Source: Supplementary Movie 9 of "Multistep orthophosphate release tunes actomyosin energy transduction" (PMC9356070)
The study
The authors combine molecular modelling, single-molecule fluorescence, kinetic models and high-speed atomic force microscopy (AFM) to study how release of phosphate from myosin relates to its force-generating shape change, the power-stroke.

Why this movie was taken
It is one of the raw high-speed AFM recordings (Movies 8-17). No cells are filmed: purified rabbit skeletal muscle actin filaments lie on a lipid bilayer on mica, with heavy meromyosin (HMM, a two-headed myosin fragment) added. In this setup the two heads of one HMM may bind two roughly parallel filaments, or heads may bind a single filament. There is no fluorescent marker; the orange scale shows surface height, brighter being higher. Two panels, a and b, each have their own clock: about 0.5 to 9.5 s in a, and 9.65 to 25.70 s in b. The clock range and frame count suggest about 0.5 s and 0.15 s per frame. White scale bars have no printed length (30 nm in a related figure). The nucleotide condition (ADP alone, with metavanadate or with para-aminoblebbistatin, or none) is not stated in the available text.

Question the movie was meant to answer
How do actin-bound myosin heads and their lever arms look, and does their configuration change over time?

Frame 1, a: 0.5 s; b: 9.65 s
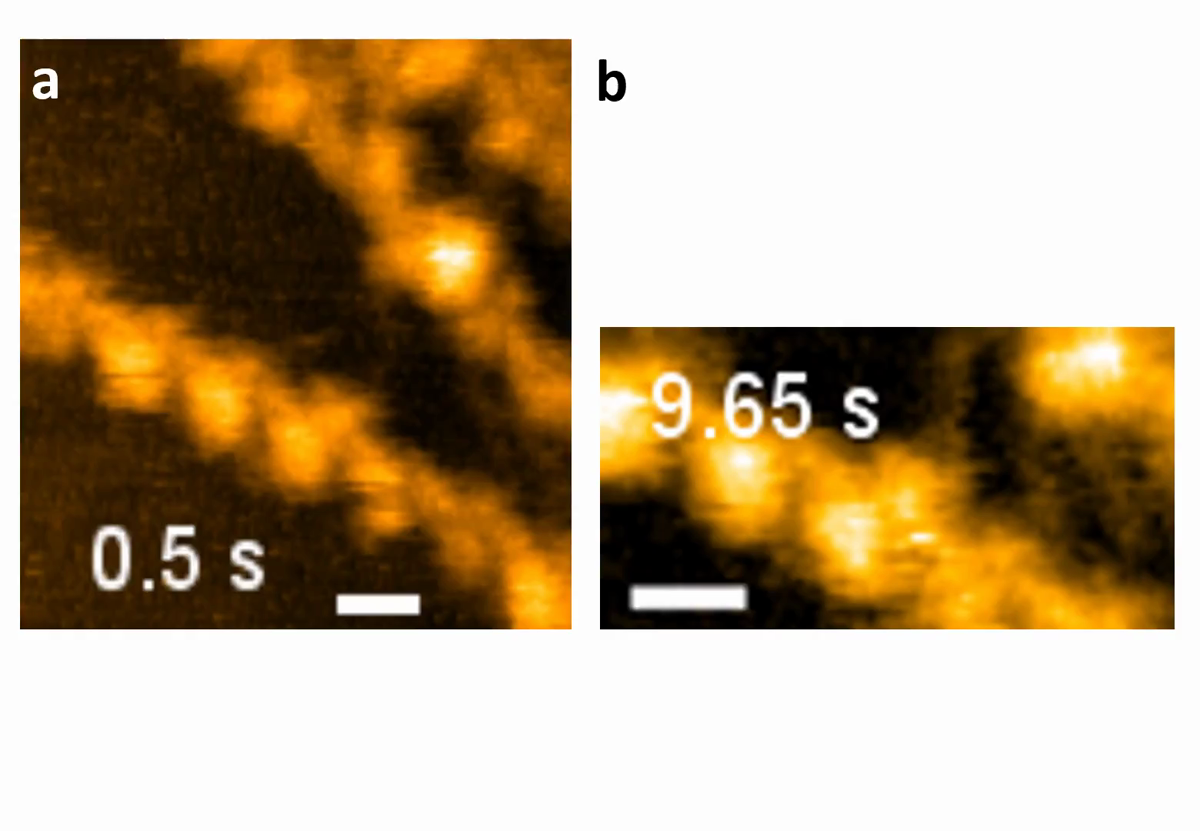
Actin filaments lie on a lipid bilayer, and HMM, a soluble two-headed fragment of muscle myosin, can bind them. Each head has a motor domain that grips actin and hydrolyses ATP, plus a lever arm that joins its partner's at a short tail. From other work, actin binding speeds phosphate release and the lever swings, the power-stroke; ADP then leaves and fresh ATP detaches the head. How phosphate release and the swing are ordered is the paper's question. This recording asks how the lever arms of bound heads sit and whether they move. The nucleotide is not stated, so I cannot assign a biochemical state.

At the start, two filaments in panel a run roughly side by side with bare membrane between them. The lower one carries regularly repeated swellings, leaning to one side. If the bar is 30 nm, they sit about 35 nm apart, close to actin's helical half-repeat, so they could be the helix itself, or heads bound where it presents favourable sites. The upper filament bears one much taller body, more likely bound HMM. In panel b, tall, partly divided bodies on the filament are probably heads too, but lever arms are not separately resolved. One frame cannot show motion.

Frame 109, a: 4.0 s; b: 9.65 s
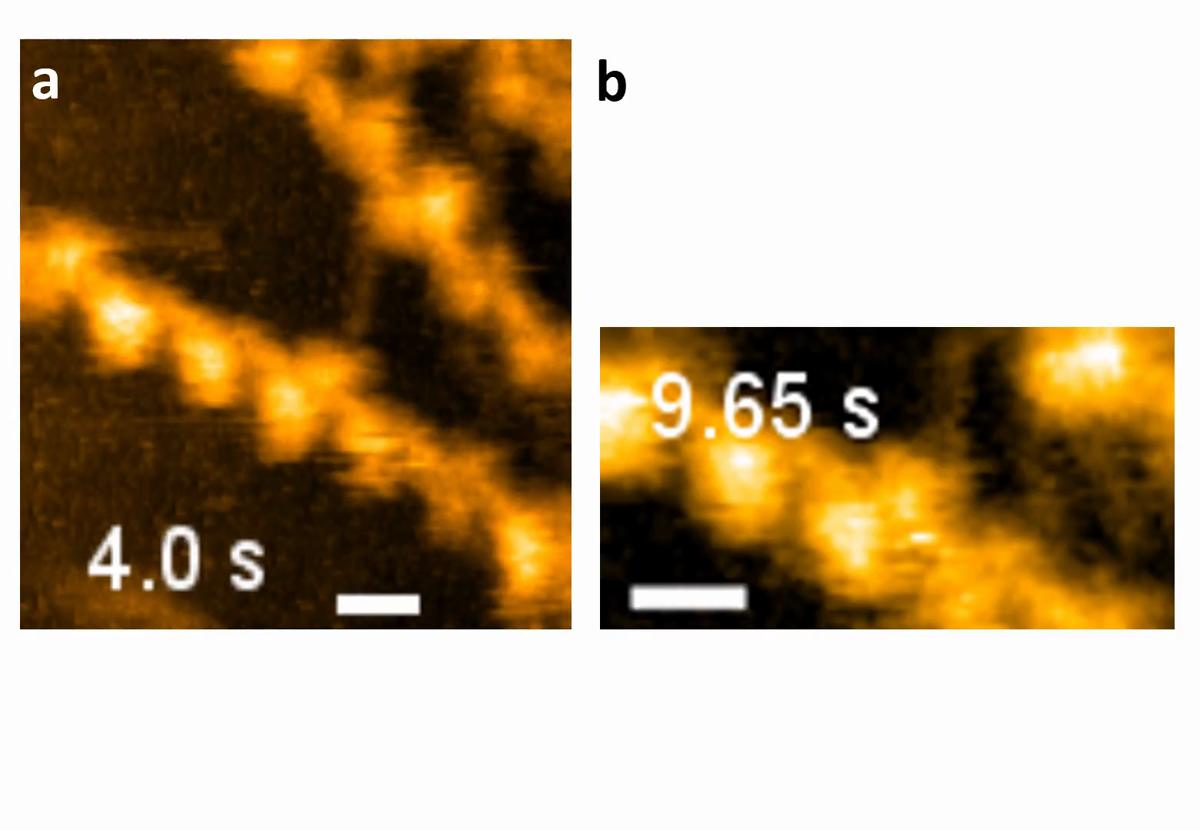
Most of the putative HMM heads on the lower filament hold their sites for the 3.5 s, while one site further along fluctuates. Three swellings keep their spacing and their lean to the same side, so any binding there outlasts several scans; the middle one is cut short at 3.0 s, when streaks cross the nearby membrane, and is back at 3.5 s. The next site shows a rounded body at 1.0 s, loses it by 2.5 s, regains it at 3.0 s and is streaky at 4.0 s. Such intermittency favours heads over bare actin helix, at least there; a loosely held head, rebinding or pushing by the tip could each cause it.

The third swelling has a smaller lobe toward the other filament. Beside it a faint, low strand spans the roughly 40 nm of membrane to the upper filament, clearest at 1.0, 3.5 and 4.0 s. It might be an HMM tail or other bridging protein, or just a membrane edge.

On the upper filament, the tall body smears out at 2.0 s, then returns lower and smaller in nearly the same place. Probably part of the HMM detached or rearranged, but this does not identify a power-stroke. The lower swellings brighten as that body shrinks, so display rescaling, not growth, may explain it. Panel b is held on its first image.

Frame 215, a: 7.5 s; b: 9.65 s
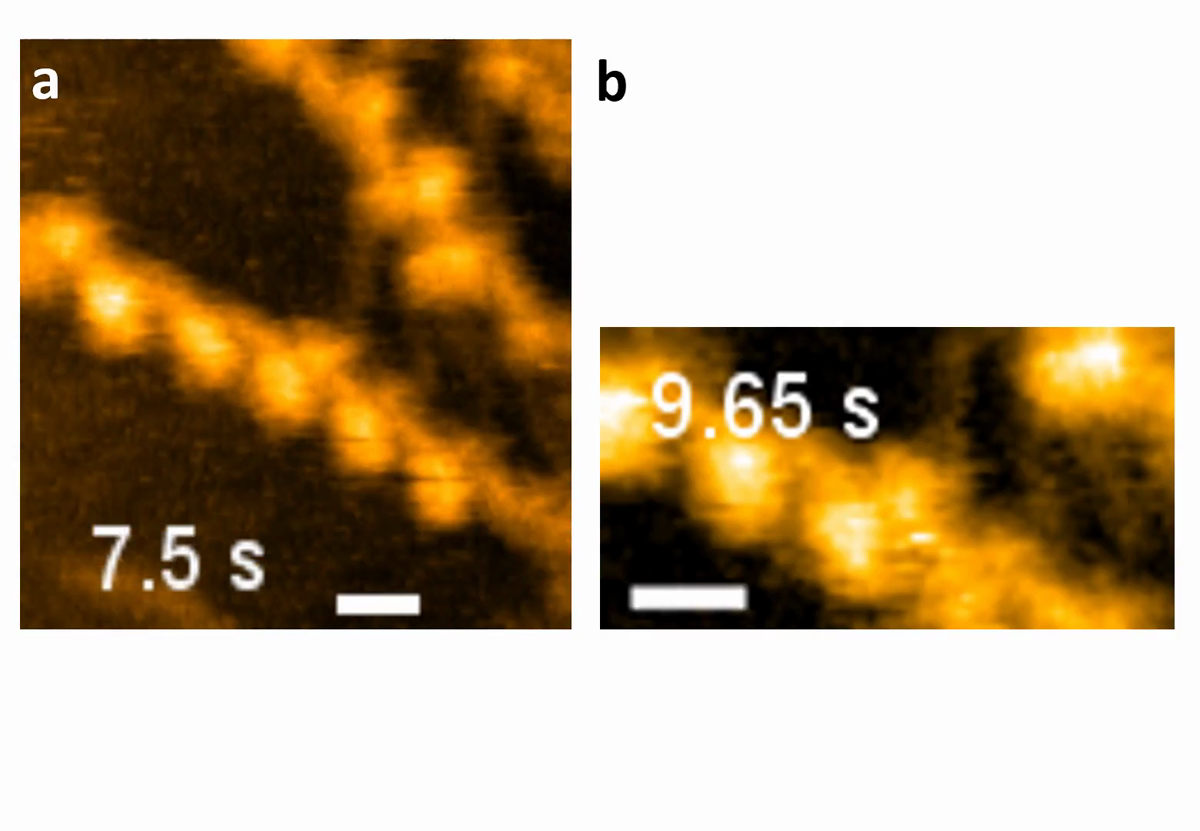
HMM heads changed places on actin by 7.0 s, in a scan also crossed by strong tip disturbances, after a quieter spell of stable binding. The fourth site on the lower filament, intermittent earlier, carries a compact body at 4.5 s and in each later view, apart from brief shape changes, so it is occupied more steadily than before.

At 7.0 s a body has appeared at the next site, about one repeat further and leaning to the same side, while the tall body beyond it has gone and long streaks cross that stretch. On the upper filament a tall, smeared patch marks the spot where a second body stands by 7.5 s, beside the first and facing the gap, as if it arrived under the tip. Gain and loss at separate sites strengthen the case for bound heads over bare helix. The lower swap could be one HMM shifting over, or independent detachment and rebinding; with streaks in the same scan, the tip may well have helped.

The faint strand between the filaments is continuous in every view from 4.5 to 6.5 s, so it is a real, lasting structure, though a tail, other bridging protein or a membrane edge would all fit. None of this shows a lever swing, since lever arms remain unresolved. Panel b is still held.

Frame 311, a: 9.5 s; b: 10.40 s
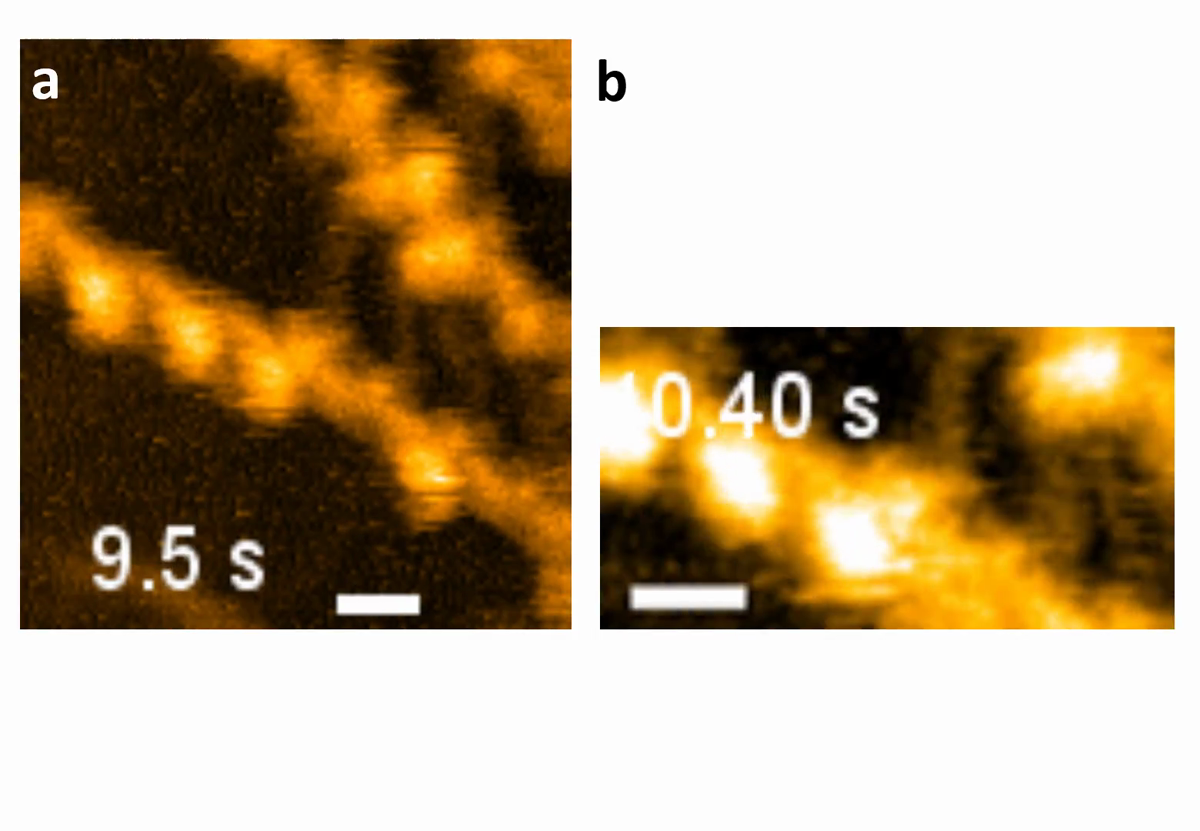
One HMM head, or a close pair, probably let go of actin between 7.5 and 8.0 s, when the body at the fourth site on the lower filament vanished within one scan interval. The site stays empty through 9.5 s, so even several seconds of steady occupancy did not make that attachment permanent. It leaves a thin, smooth stretch of actin, further evidence that these swellings are bound protein, not the helix. The body that arrived one repeat further along remains, so its neighbour's loss did not dislodge it. ATP-driven release, slow dissociation or a knock from the tip could each explain the loss.

The other main heads hold, including the two bodies on the upper filament. Panel b now runs and, from its clock and matching layout, probably continues the same region at closer range and faster scanning. Its bodies keep their places to 10.40 s, and their brightening saturates the display, so it cannot be read as a lever-arm change.

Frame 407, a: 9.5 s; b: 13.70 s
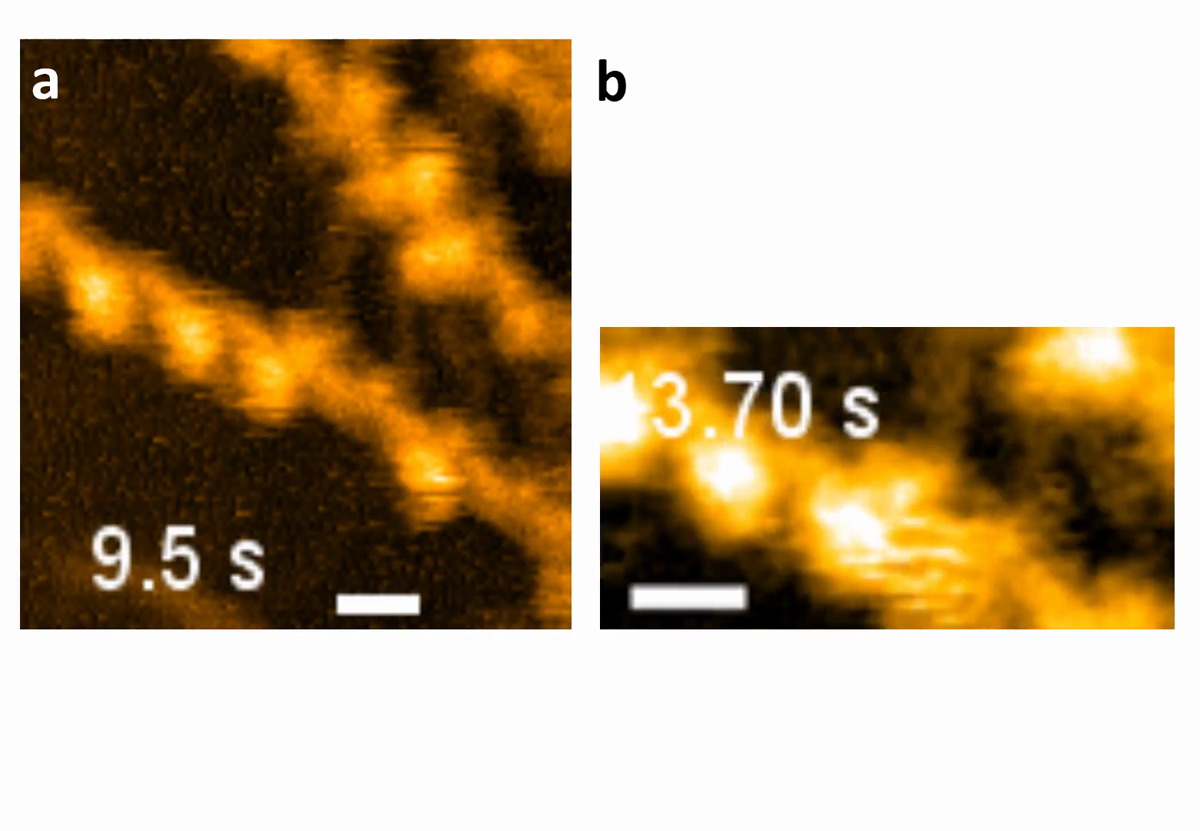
An HMM head is probably making loose contact again near the empty fourth site on the lower filament. That stretch stays low through 12.65 s, apart from brief streaks close to the third body. At 12.80 s a small raised spot appears there, roughly one repeat from the third body; it recurs, joined by short streaks, in the next scans, and by 13.70 s it has broken into streaks running back to that body. Streaks mean something moved while the tip was crossing it, so this is mobile protein, not a head firmly docked on actin.

It could be a new HMM arriving, or the partner head of the molecule at the third site reaching along the filament; tip contact may add to the motion. The third body keeps its place but varies in outline, and its smaller lobe toward the other filament is separate in most views, about 14 nm from the main peak. That lobe could be a second head or lever region, and its steady position gives no sign of a swing. The other bodies hold; panel a is now held on its last image.

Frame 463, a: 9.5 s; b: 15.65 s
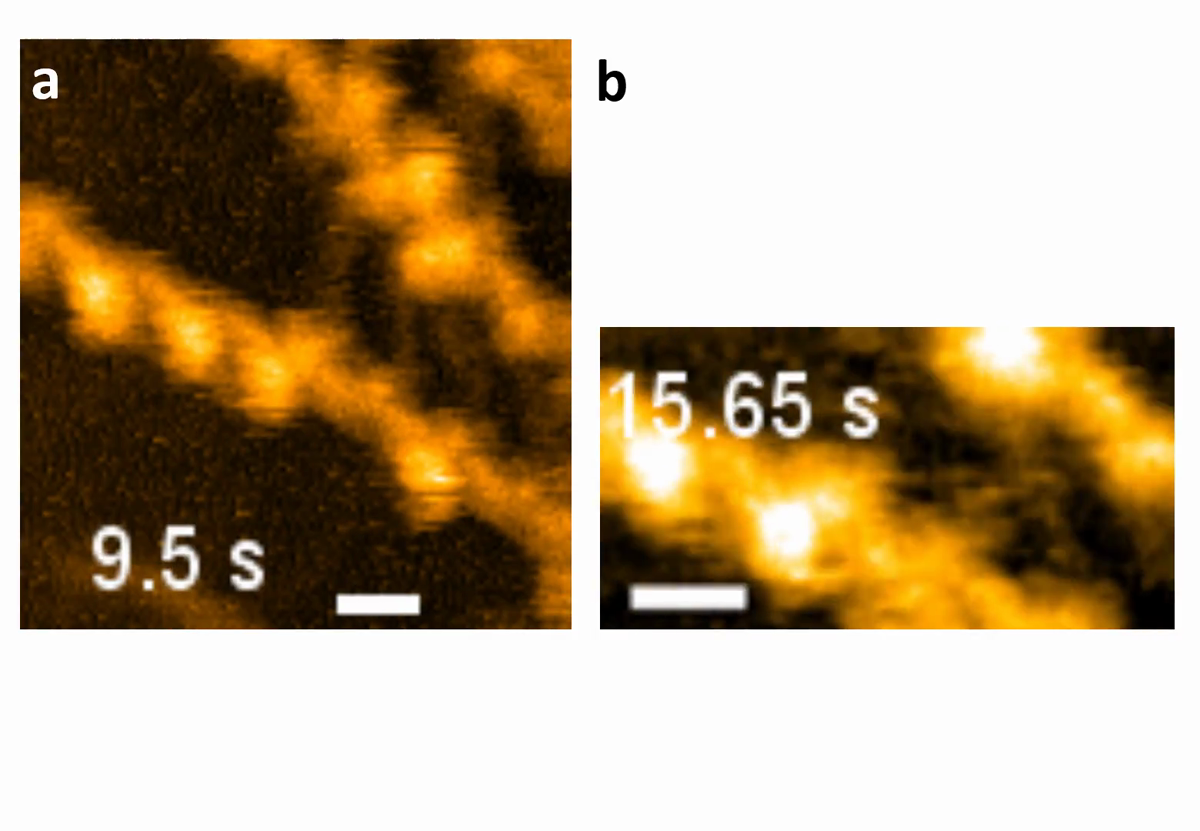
The mobile protein beside the third HMM on the lower filament does not settle into a firmly bound head, and the contact fades. Streaks fill the stretch toward the empty fourth site from 13.70 to 14.30 s, become fewer from 14.45 s, return briefly at 14.75 and 15.50 s, and are nearly gone by 15.65 s, leaving only low actin. A contact lasting nearly three seconds without docking fits a weakly held or tethered head searching along actin, or loose protein swept by the tip; neither can be excluded.

The third HMM stays attached throughout, so losing this partner, if it was one, did not release it. Its smaller lobe toward the other filament, probably a second head or lever region, stays at much the same distance from the main peak through 15.50 s. It is less separate at 15.65 s, as the scan window moves. That is a small change in outline, not a resolved swing.

By 15.65 s bodies on both filaments have shifted the same way, so this is mainly drift or reframing, not HMM stepping.

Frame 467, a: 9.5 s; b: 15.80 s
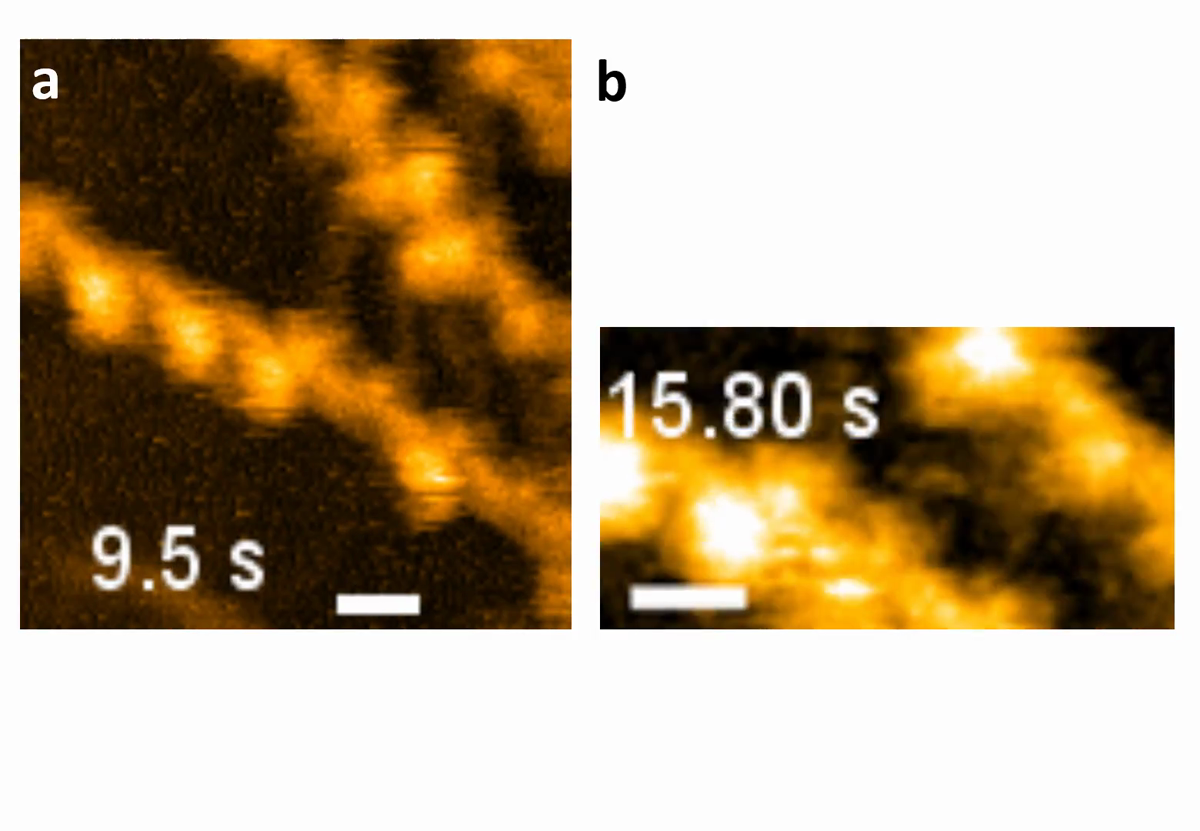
Mobile protein is touching the lower actin filament again beside the third HMM, so the fading I described at 15.65 s was a pause, not the end of the contact. At 15.80 s short, tall streaks lie between that HMM and the empty fourth site. The farthest is about one repeat away, on the side where the other heads sit. A streak only a few scan lines deep means the protein stayed under the tip very briefly, so this is not yet a docked head. Repeated contact in the same stretch slightly favours a tethered partner head or a locally retained HMM, though a new arrival or tip-dragged protein remains possible.

The third HMM and its smaller lobe persist, without a resolvable lever swing. Bodies on both filaments have shifted the same way again, less toward the top of the scan, as drift during scanning would produce; this is not evidence that myosin slid the filaments.

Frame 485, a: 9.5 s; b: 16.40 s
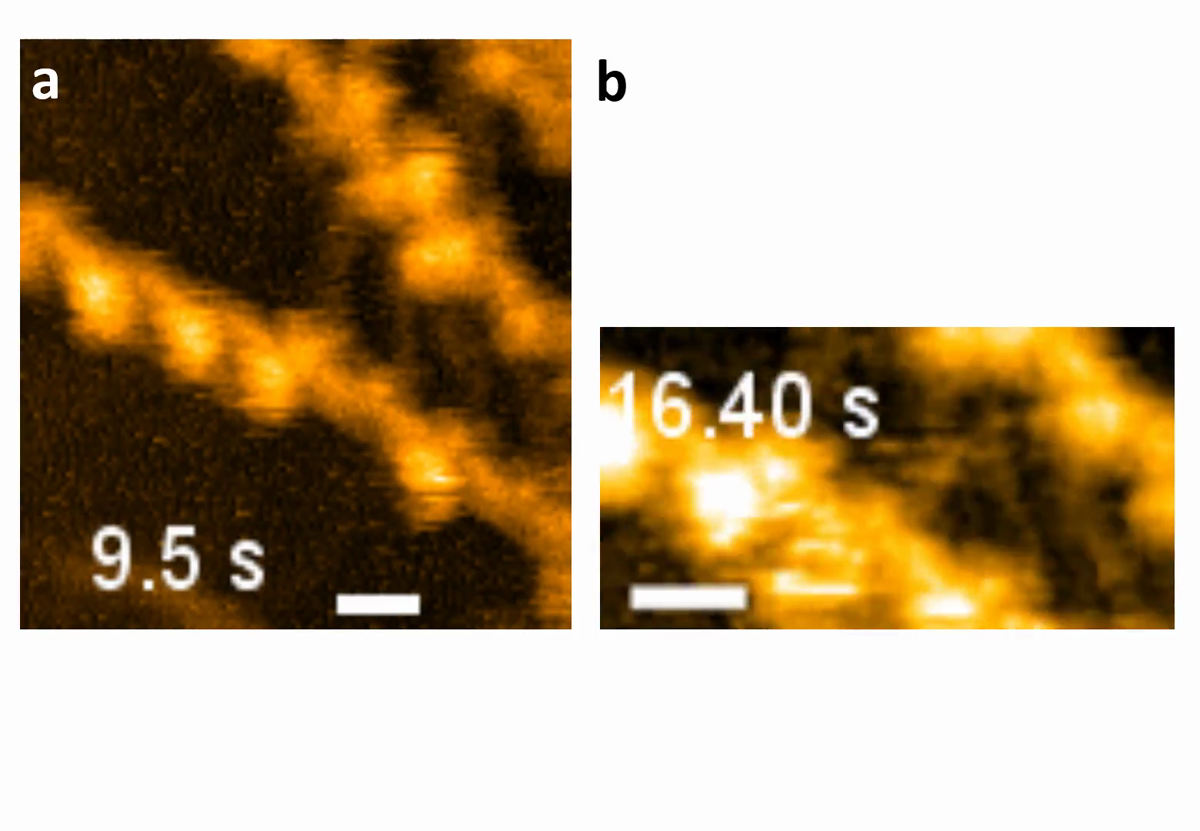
Mobile protein now keeps returning to one place, the vacated fourth site on the lower filament, instead of sweeping along the stretch. In every scan from 15.80 s it lies about 30 nm from the third HMM, roughly one actin repeat. It is streaky at 15.95 s, a flat patch at 16.10 s and compact at 16.25 s, then breaks into several streaks by 16.40 s, some spread farther off the filament axis. This looks like repeated weak binding to a favourable actin site that has not become stable docking. The persistence strengthens the case for a tethered partner head or a locally retained HMM over chance arrivals, though tip disturbance could still produce the streaks.

The third HMM and its smaller lobe remain, with no resolved lever swing. The tall body emerging farther along at 16.25 s is probably the fifth-site HMM seen earlier: it is about two repeats from the third, and continued drift carries it into view, so this is not new binding.

